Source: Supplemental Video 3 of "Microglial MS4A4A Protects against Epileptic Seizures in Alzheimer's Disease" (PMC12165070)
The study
The authors ask what the Alzheimer's-associated gene Ms4a4a does in microglia, the resident phagocytes of the brain, and in seizures. They use patient tissue, knockout mice and cultured cells, and test phagocytosis, metabolism and calcium signalling.

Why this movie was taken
It is one of a set (Videos 3-5) comparing calcium in cultured primary mouse microglia given a stimulus. Left panel: wild type (WT); right panel: Ms4a4a knockout (KO). Red is Rhod-2, a calcium dye loaded into the cells; brighter red means higher calcium. In this type of experiment baseline was recorded first and the stimulus was added during imaging. The stimulus is not labelled: most likely 6 µm beads, but possibly amyloid β 1-42 (tagged with HiLyte Fluor 488, a dye not displayed here) or another stimulus; the moment of addition is not marked. The printed clock runs from 0 to 1.442 min over 89 frames, about 1 s apart. There is a scale bar, but its length is not given.

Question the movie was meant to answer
Does the calcium signal change over time in WT and KO microglia, and do the two genotypes behave alike or differently?

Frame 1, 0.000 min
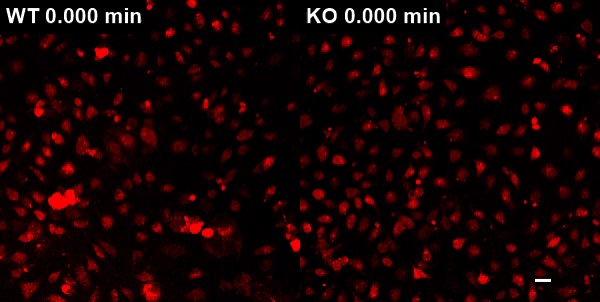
These are cultured microglia, brain phagocytes that hold resting cytosolic calcium near 100 nM by pumping it out across the plasma membrane and into the endoplasmic reticulum. In microglia generally, surface receptors that sense ATP, debris or amyloid can trigger IP3-driven release from the ER, followed by entry through store-operated or ligand-gated channels. The resulting rise helps drive actin remodelling, motility and engulfment. Ms4a4a encodes a four-pass membrane protein that, in macrophages, associates with receptors such as Dectin-1 in lipid rafts, and some MS4A relatives influence calcium entry. Its loss could therefore alter how a stimulus is converted into a calcium signal.

Both cultures are probably at baseline. Most cells show dim to moderate Rhod-2 signal filling compact, oval or spindle-shaped bodies, with neither population uniformly bright. Cells differ in brightness within each genotype, which may reflect resting calcium, dye loading or cell thickness, because Rhod-2 is not ratiometric. A few WT clumps are saturated; they are probably stressed or dying cells, or piled-up cells holding excess dye, and cannot report a further rise. Some broad, faint WT cells are probably spread thin. The genotypes look broadly similar, and each cell's own change over time will be the meaningful comparison.

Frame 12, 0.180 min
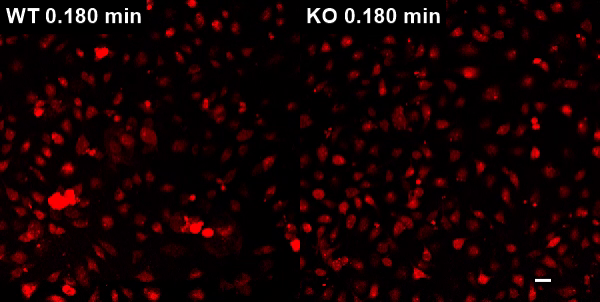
Both genotypes are still holding calcium near their resting level. Over about 11 s, individual WT and KO microglia keep nearly the same Rhod-2 brightness, and no cell shows a clear transient or passes a wave to its neighbours. Pumps and leaks therefore appear to be in balance. In microglia generally, IP3-driven store release would lift the signal within seconds, so a strong, synchronous response should have been visible at this frame rate. Losing Ms4a4a causes no obvious spontaneous activity here, although small differences in resting calcium cannot be excluded with a non-ratiometric dye.

Some WT cells look marginally dimmer, which could be slight bleaching or focus drift rather than calcium removal. By the latest frame, WT cells along the lower edge have shifted slightly together; this probably reflects dish or focus movement, possibly from adding fluid, so their brightness changes are not evidence of a calcium response. The steadiness gives a usable baseline for both cultures.

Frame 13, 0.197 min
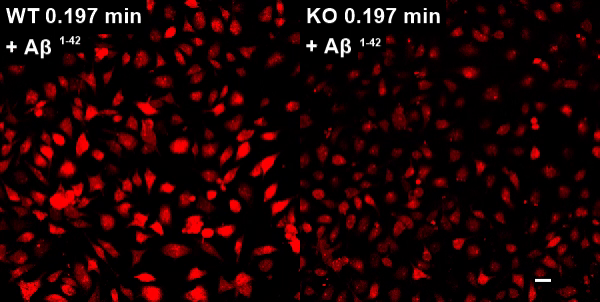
Amyloid β 1-42 is now marked as present in both dishes, and the WT microglia have abruptly raised their cytosolic calcium while the KO cells have barely begun to change. About two-thirds of WT cells more than double their Rhod-2 signal in one frame, and tapered ends and thin processes now show up. Bleaching or uneven loading cannot produce this, and the rise is too broad for a wave passing from cell to cell. Amyloid probably engages surface receptors coupled to ER release or calcium entry channels, though shear or ATP released during addition could contribute. Some WT cells stay dim, so responses vary.

KO cells in the upper part of the culture keep their baseline signal, while those below gain about 10-20%. A scanned image is built line by line, so the KO culture may have been caught just as it started to change; this one frame therefore cannot say whether KO cells lag or fail. Some broad, faint WT cells vanish and outlines sharpen, so a focus change at addition may exaggerate the WT jump. The label identifies the stimulus as amyloid rather than beads.

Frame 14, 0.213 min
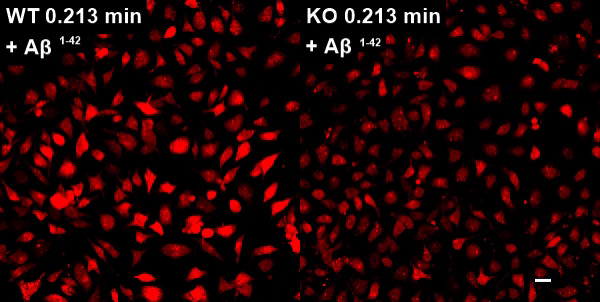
The KO microglia now show a shared rise too, but a much smaller one than WT. Typical KO cells stand about 40% above their own baseline in Rhod-2, whereas typical WT cells stand at about 2.4 times theirs. KO cells in the upper part of the culture make most of their step in this one second, after those lower down had begun a frame earlier, which fits a change that arrived midway through the previous scan. The near-simultaneous step could be a modest calcium rise triggered by amyloid in most KO cells. Outlines also sharpen and bright spots become clearer inside several bodies, so a focus change at addition could account for part of it. The spots may be dye held in organelles, such as mitochondria or lysosomes, rather than local calcium release.

The WT cells keep their calcium high one second after the jump. Some look slightly dimmer, but a single frame cannot separate early clearance by pumps from flicker. A maintained level would fit continued store release or entry balancing removal. The size of the early step, more than its exact moment, separates the genotypes so far.

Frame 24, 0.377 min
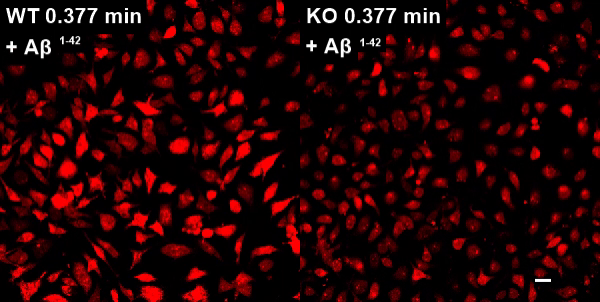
The WT microglia are not just sustaining their calcium but still raising it, toward a peak about 9 s after the jump. Rhod-2 signal climbs by roughly a further eighth across the culture, with more than a third of cells clearly gaining, including star-shaped and spindle cells around the bright clump and toward the lower edge; very few dim. Brief store release alone would usually begin to decay as pumps remove calcium, so continued entry, perhaps store-operated, probably outpaces removal, although slow dye response could also delay the peak. Weakly responding cells stay dim beside bright ones, so the signal is not visibly spreading between neighbours.

The KO population mostly holds the modest level it stepped to at addition. About one cell in seven goes higher, among them scattered cells in the upper left and upper right and a strong responder toward the lower right, while their neighbours change little. These rises are too local for focus drift, so some KO cells can still raise calcium well beyond the shared step. Without Ms4a4a the early response to amyloid is weaker; whether it is also delayed remains open.

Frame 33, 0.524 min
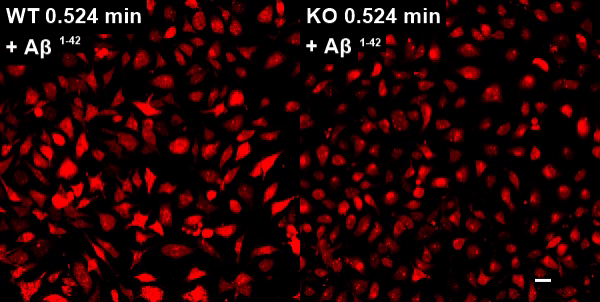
The KO microglia are now raising calcium further, slowly and cell by cell. Over about 9 s, roughly a third of KO cells gain clearly in Rhod-2 signal, including an elongated cell near the centre of the culture, a rounded pair below it and one near the right edge. Others change little and outlines keep their shape, so focus drift alone is unlikely. Amyloid probably still reaches a calcium pathway without Ms4a4a, but receptor clustering or channel coupling may be less efficient, so cells cross threshold late and at different times. Spontaneous activity is a weaker explanation, given the quiet baseline.

The WT cells hold most of their gain but have passed their first peak, with about a fifth clearly dimmer and an occasional small cell at the upper left newly brighter. Removal may be starting to edge past entry; the small overall fall is no larger than the fading seen before amyloid, so bleaching could look similar.

The KO response now looks slower as well as smaller: a modest shared step followed by staggered rises.

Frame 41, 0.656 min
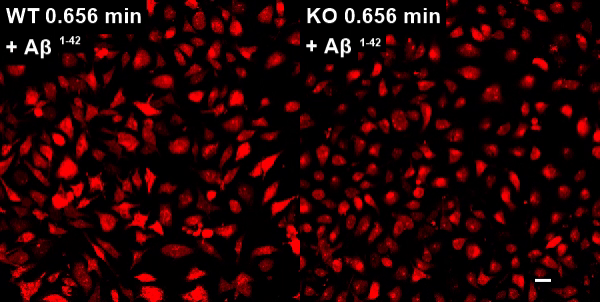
The KO microglia are now building a broad, staggered calcium rise, so that the culture as a whole approaches twice its baseline signal. Nearly a quarter of KO cells gain clearly in Rhod-2 over these 8 s, including one at the lower edge and a rounded one above and to its right, and close to half now exceed twice their own baseline. Different cells start at different moments and near neighbours are barely more synchronous than distant cells, which argues against a travelling wave. Each cell probably crosses its own threshold after a variable delay. What KO cells lack is the large synchronous step of WT, rather than the ability to respond, consistent with less efficient coupling of amyloid to calcium.

The WT microglia hold calcium high as a population, while individual cells also follow their own timing. A broad cell left of centre gains signal and stays bright, and an oval cell in the upper right of the culture rises over the last 2-3 s. About as many cells gain as lose signal, so the plateau is a sum of unsynchronised responses, with some cells releasing or admitting calcium late as others begin to clear it. The gap between genotypes is narrowing.

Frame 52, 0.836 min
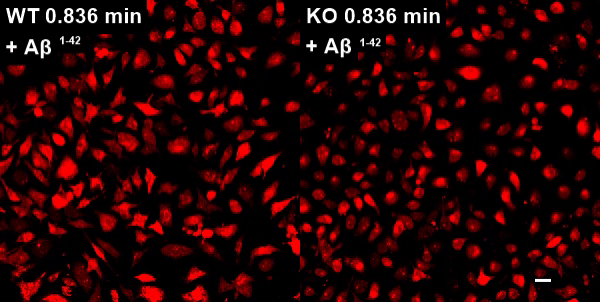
The KO microglia reach their collective calcium peak in this interval, about 35 s after amyloid appeared, as late risers are balanced by early responders that are already clearing. The typical KO cell stands near 1.9 times its baseline Rhod-2 signal at about 0.76 min, then the total starts to ease. A broad cell in the upper part of the culture climbs to a strong signal and one near the lower edge jumps, while the rounded cell and the lower-edge cell that rose earlier dim again. Because rises and falls occur side by side, local release and clearance explain them better than bleaching or focus. KO cells can therefore raise calcium and remove it; the defect probably lies in how quickly and synchronously amyloid engages that machinery.

The WT population is not declining yet. A second, smaller set of WT cells gains signal, including several in the upper-left cluster and along the upper edge, and offsets the ones that dim, so the plateau lies close to its first peak. Calcium entry and removal thus still balance across the culture. The two genotypes are at their most alike so far, differing mainly in the speed of onset and a remaining gap in size.

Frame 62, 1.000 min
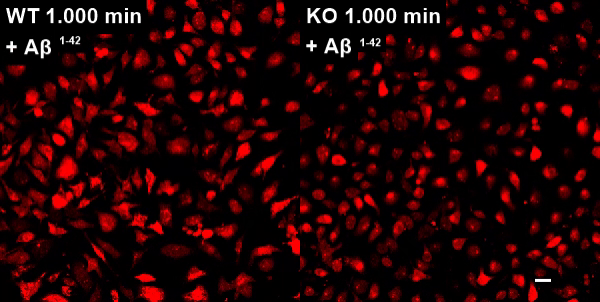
Both cultures now turn from net gain to net loss of calcium signal, about 40-50 s after amyloid appeared. In KO, clearly dimming cells outnumber rising ones by more than three to one, and the culture loses nearly a tenth of its Rhod-2 signal in 10 s. Pumps probably now outpace release and entry in most responders, the broad upper cell among them. Recruitment still continues: a tapered cell in the upper left of the culture brightens by about 0.95 min and stays high, and a rounded cell near the left side, one right of centre and one at the lower edge follow toward the end. They lie far apart and their neighbours do not rise with them, which argues against a spreading ATP wave and favours each cell crossing its own threshold.

The WT population begins a slow decline of similar size, from calcium clearance, bleaching or both. One cell near the centre goes against this trend, rising within about 2 s around 0.9 min and holding. That cell had responded to amyloid at once and then largely cleared, so this is a second rise, and such a fast step probably reflects fresh store release or channel opening. Its machinery remains excitable after recovery.

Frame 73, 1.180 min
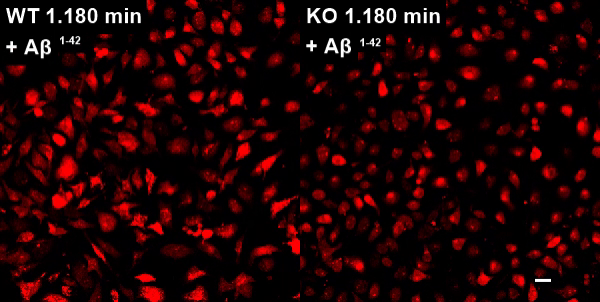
Both cultures are now losing calcium signal, and the KO microglia lose it faster. KO cells shed about 13% of their Rhod-2 signal over 11 s, more than twice the fading seen before amyloid, and over a third dim clearly. Several tapered cells right of centre and a recently risen cell at the lower edge fade. Other earlier responders stay bright, so removal differs between cells and is probably partly pump-driven. A few KO cells go the other way: a broad, speckled cell left of centre and a compact neighbour gain a modest signal. Late recruitment has nearly ended.

The WT population declines by about 9%, with more than a quarter of cells clearly dimmer and almost no new risers, though the typical cell still stands more than twice above its baseline. Calcium entry probably still offsets much of the removal, and bleaching would add to dimming in both genotypes. The KO culture's slow rise is therefore proving transient, while WT keeps more of its gain. Less sustained entry without Ms4a4a would fit this, as would a weaker initial trigger that leaves less to sustain.

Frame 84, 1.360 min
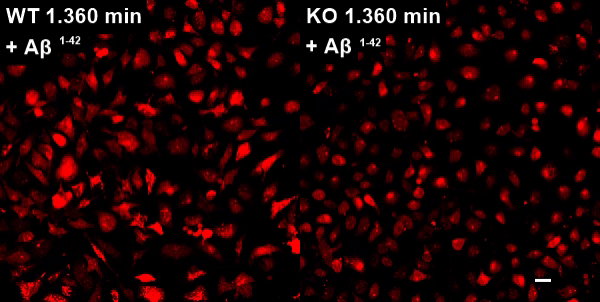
The KO microglia are now mainly clearing calcium, and the typical cell has come back to within about 10% of its baseline Rhod-2 signal. Over about 11 s, the tapered upper-left cell that had risen by about 0.95 min loses signal progressively. A rounded cell near the left side, one right of centre and the recent riser at the lower edge also fade. Other bright cells dim less and outlines keep their shape, so bleaching or focus drift alone explains this poorly. Pumps returning calcium to the ER or out of the cell probably outpace entry in these responders, giving rises that last tens of seconds. No clear new surge replaces them, so recruitment has nearly stopped.

The WT microglia are declining too, by about a tenth in this interval, but from a higher level: about 70 s after the jump the typical WT cell still shows nearly twice its baseline signal. Continued entry probably slows the fall, though part of the decline may be bleaching. The genotype gap, which had narrowed, is opening again because KO cells recover sooner; absolute calcium cannot be compared with this dye.

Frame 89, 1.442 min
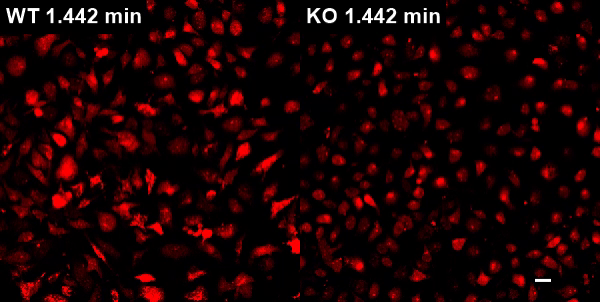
Both cultures are still slowly losing calcium signal over these last 5 s rather than settling at a steady state. WT and KO each lose a further 3-4%, about the pace of the preceding seconds, so removal, bleaching or both continue. About 75 s after the jump the typical WT cell still shows about 1.8 times its baseline Rhod-2 signal, so in most WT cells the response outlasts the recording. The typical KO cell is back near baseline, with about a quarter still clearly raised. One rounded KO cell near the middle of the culture rises over about 3 s and begins to fall again; it had risen and cleared about 45 s earlier, so this is a repeat response rather than new recruitment.

The amyloid label disappears at the end, but no sudden drop in calcium accompanies it, so it is probably the end of the annotation rather than washout.

Overall, amyloid is followed by a large, synchronous and long-lasting rise in WT, and in KO by a small shared step, a staggered rise that peaks late, and return close to baseline. This fits Ms4a4a helping couple amyloid sensing to calcium release or entry, though the movie cannot identify which step. The abrupt change in focus at addition, bleaching and the non-ratiometric dye limit how precisely the difference can be sized.

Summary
Microglia keep resting cytosolic calcium low and raise it when surface receptors open channels or trigger ER release; pumps then remove it. Until 0.180 min, WT and KO cells hold similarly modest Rhod-2 signals, fading about 5%. At 0.197 min, as the amyloid β 1-42 label appears, most WT cells jump together to about 2.4 times baseline. KO cells make a smaller shared step, to about 1.4 times by 0.213-0.230 min. A focus change accompanies the addition and may contribute to both. WT signal climbs to a first peak near 0.34 min, stays close to it until about 0.84 min as scattered cells rise late, then declines. KO cells brighten one after another, without a wave, until the culture peaks near 1.9 times baseline at about 0.76 min, then fall. At 1.442 min typical WT cells remain at about 1.8 times baseline, while typical KO cells are close to baseline. Pump clearance and bleaching both probably contribute: the weakest responders end about 20% below their own baseline, so the true calcium may be higher than it looks in both.

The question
Yes, calcium changes in both genotypes, and they behave differently. WT microglia show a fast, large, long-lasting rise; KO microglia show a small early step, a staggered rise that peaks about 35 s after amyloid, and near-complete recovery. The 0.000 and 0.213 min frames show the main contrast, 0.656 and 0.836 min the KO rise and the narrowest gap, and 1.442 min the reopened gap. The answer is partial: the direction is clear, but its size and cause are not. There is one field per genotype, a non-ratiometric dye and a discontinuity at addition. This movie has no vehicle control, but the companion PBS movie (Video 5) shows no comparable rise in either genotype, which makes fluid addition alone a weaker explanation. The on-screen label gives amyloid; the companion Video 4 is the one labelled beads. Ms4a4a probably supports coupling of amyloid to calcium, but the step is unknown.

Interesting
1. More than half of KO cells at some time exceed twice their baseline, but at scattered moments, and most recover. Losing Ms4a4a may raise the threshold and shorten the response while sparing the calcium machinery. In mast cells, silencing MS4A4A reduces calcium influx after IgE crosslinking (PMC11663944), so weaker store-operated entry is plausible. Confident in the pattern, less in the mechanism. Test: an amyloid dose series, calcium-free medium then calcium re-addition, ATP and ionomycin controls, and re-expression of Ms4a4a.

2. WT signal falls unevenly, and individual cells of both genotypes can clear calcium and then rise again. In human fetal microglia, brief amyloid exposure gave a calcium peak that returned to baseline within 2 min through amylin receptors (PMC5639602); the WT response here might do the same if recorded longer. Fairly confident that the decline is uneven; its cause is uncertain. Test: longer recording with a ratiometric dye, store-operated channel block, an amylin receptor antagonist and a bleaching control.

3. Small bright spots become clearer inside KO bodies at 0.213 min, and some WT cells look speckled and ragged late on, especially near the lower edge. Rhod-2 tends to accumulate in mitochondria because of its positive charge (PMC12271852), so this could report mitochondrial calcium, linking to metabolism, or else lysosomal dye, blebbing or the focus change. Low confidence. Test: mitochondrial and lysosomal markers, a mitochondria-targeted calcium sensor, uniporter block and viability dye.

